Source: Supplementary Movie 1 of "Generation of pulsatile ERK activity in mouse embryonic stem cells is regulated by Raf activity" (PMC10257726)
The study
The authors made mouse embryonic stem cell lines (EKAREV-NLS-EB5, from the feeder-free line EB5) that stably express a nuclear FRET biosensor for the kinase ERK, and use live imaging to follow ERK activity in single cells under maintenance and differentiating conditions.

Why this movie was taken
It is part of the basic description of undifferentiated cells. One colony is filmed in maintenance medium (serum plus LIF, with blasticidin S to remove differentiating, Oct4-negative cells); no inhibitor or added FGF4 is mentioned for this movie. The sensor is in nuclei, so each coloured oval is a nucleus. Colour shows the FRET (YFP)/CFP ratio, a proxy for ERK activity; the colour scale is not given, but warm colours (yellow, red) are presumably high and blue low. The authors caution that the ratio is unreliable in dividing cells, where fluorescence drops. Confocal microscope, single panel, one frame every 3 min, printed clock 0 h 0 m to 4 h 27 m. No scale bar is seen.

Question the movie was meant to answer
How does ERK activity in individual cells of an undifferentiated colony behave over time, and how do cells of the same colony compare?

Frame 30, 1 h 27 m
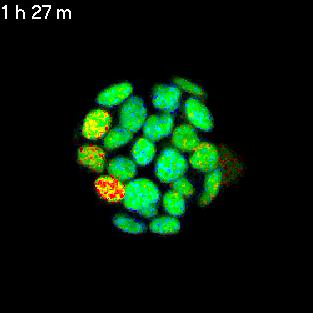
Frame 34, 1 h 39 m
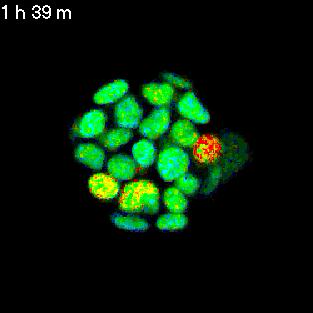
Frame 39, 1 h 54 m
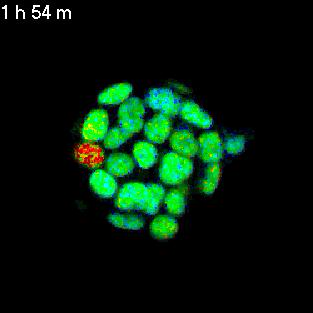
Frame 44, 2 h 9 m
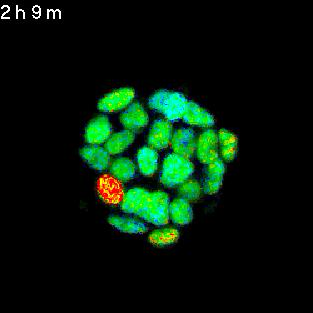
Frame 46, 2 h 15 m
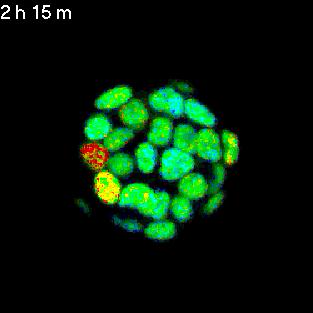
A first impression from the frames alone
Near-synchronous, unusually brief ERK burst in many cells of a colony that otherwise pulses asynchronously. Seen: between 1 h 42 m and 1 h 45 m at least eight of about 19 followable nuclei rise within one frame, and most have fallen by 1 h 48 m. This is shorter than many single-cell pulses in the same movie (about 6 to 20 min, up to 30 min). Non-responders form patches, and recently active cells mostly do not re-fire. Inference: a short shared stimulus reached cells that were ready to respond. It could be a ligand pulse, a mechanical disturbance of the colony or a stage or medium disturbance. The brevity hints at a different kind of event from spontaneous pulses. Neither the background nor the one-cell-at-a-time pattern predicts it.

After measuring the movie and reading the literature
Stem cells briefly switch on ERK together
In one stem-cell colony whose cells normally switch the kinase ERK on at separate times, 9 of 17 measurable nuclei brighten within the same three-minute frame and mostly fade within the next two, and the authors already print those frames and describe part of the event as synchronised pulses.

Mouse embryonic stem cells in this colony switch ERK on in short, mostly separate pulses. The first reader noticed many doing so together at 1 h 45 m. That is correct. In frame 36, 9 of 17 matched nuclei rise by more than 0.10 ratio units in one step, against a mean of 0.9 per frame. Randomly shifting each cell's trace rarely gives so many coincident rises (P = 0.0002; 0.0007-0.003 at four cut-offs).

The cause is untested. No raw channels, second colony, faster imaging or inhibitor at the event is available. Brightness and movement are ordinary in that frame, and bright nuclei sit beside unresponsive ones, so an acquisition fault is unlikely. One measurement goes the other way: apparent nuclear area drops by about 5%, in the lowest 3% of steps. A slight focus change, or a brief osmotic or mechanical disturbance, therefore remains open.

Other parts of the description are weaker. The pulses are only marginally shorter than ordinary ones, 12 of 34 of which also last one frame. Recent activity does not reliably block a response, since cell 3 fires about 20 minutes apart. Responders are only modestly clustered. At frame 73 a smaller rise, 4 of 13 nuclei, includes the same two central cells, but it does not survive correction for the number of frames.

The same test finds no burst in 0 of 3 other movies outside the Raf-inhibitor pulse, with few tracks.

The event is in the source paper. Figure 1A prints frames 33-38. Figure 2 plots cells 1, 9 and 10 pulsing together at T = 35-37 and cells 9 and 10 at T = 72-74, and the Discussion suggests a diffusible factor such as an FGF4 wave reaching only responsive cells. That is close to the first reader's inference.

What remains is small. The event is wider than three named cells, and a cell classed as inactive rises slightly with it. For one pair, cells 9 and 10, correlation over the first 40 frames falls from 0.87 to 0.31 without frames 36-38. Over 80 frames without both events it stays at 0.55 raw and 0.30 detrended, so some shared behaviour may persist outside the events. Supplementary Figure S3, with other synchronised groups, could not be seen.

A short signal shared within the colony is the best explanation, about even odds, with disturbance the main rival. Collective ERK events are known in skin and epithelium as radial waves; no front is resolved here. The finding is real, already reported, and scores low.

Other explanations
1. Stage, medium, osmotic or mechanical disturbance: about 30%. For: zero lag, short, and apparent nuclear area down about 5% (3rd percentile). Against: no brightness or position step, and incomplete participation. Needs another colony in the same dish.
2. Ratio, focus or display artefact: about 10%. For: the same area dip; no raw channels. Against: neighbours in the same frame stay flat and the strongest cells take 1-2 frames to decay.
3. Chance overlap of independent pulses: under 2% for frame 36. For frame 73 alone it is not excluded.
4. Signal from a dividing or dying neighbour, as in epithelial waves: about 8%. A cell on the right divides at frames 34-38, but the rise does not fall with distance from it (r 0.11-0.25). Dying cells were not systematically scored.

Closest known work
PMC10257726 (source, opened): nearest. Same event, same cells, same kind of proposed cause. It names three cells; left over are only the wider count (9 of 17), the chance test and the dependence of one pair's correlation on the event.
PMC8918804 (opened, passages on synchrony, neighbours and correlation only): heterogeneous single-cell ERK pulses in mouse ESCs; the passages returned mention no colony-wide burst; not read in full.
PMC11308913 (opened in passages): apoptosis-triggered radial ERK waves in MCF10A, via MMP and EGFR; collective too, but with a front and a dying cell.
PMC4337632 (abstract only): spontaneous ERK bursts spreading radially in mouse skin; TPA-stimulated spread depends on EGFR.

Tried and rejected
Brightness or position step at frame 36: none. Focus or size step: not rejected, area 0.953, 3rd percentile. Origin at the dividing cell: no fall with distance. Frame 73 as an independent significant burst: fails correction (2 of 7 tracked cells). Repeats in S2-S4: none, low power. Brightness dips at frames 76, 78, 79 do not coincide with either event. Long tracks broke at crowded edges, so frame-to-frame matching was used as well.

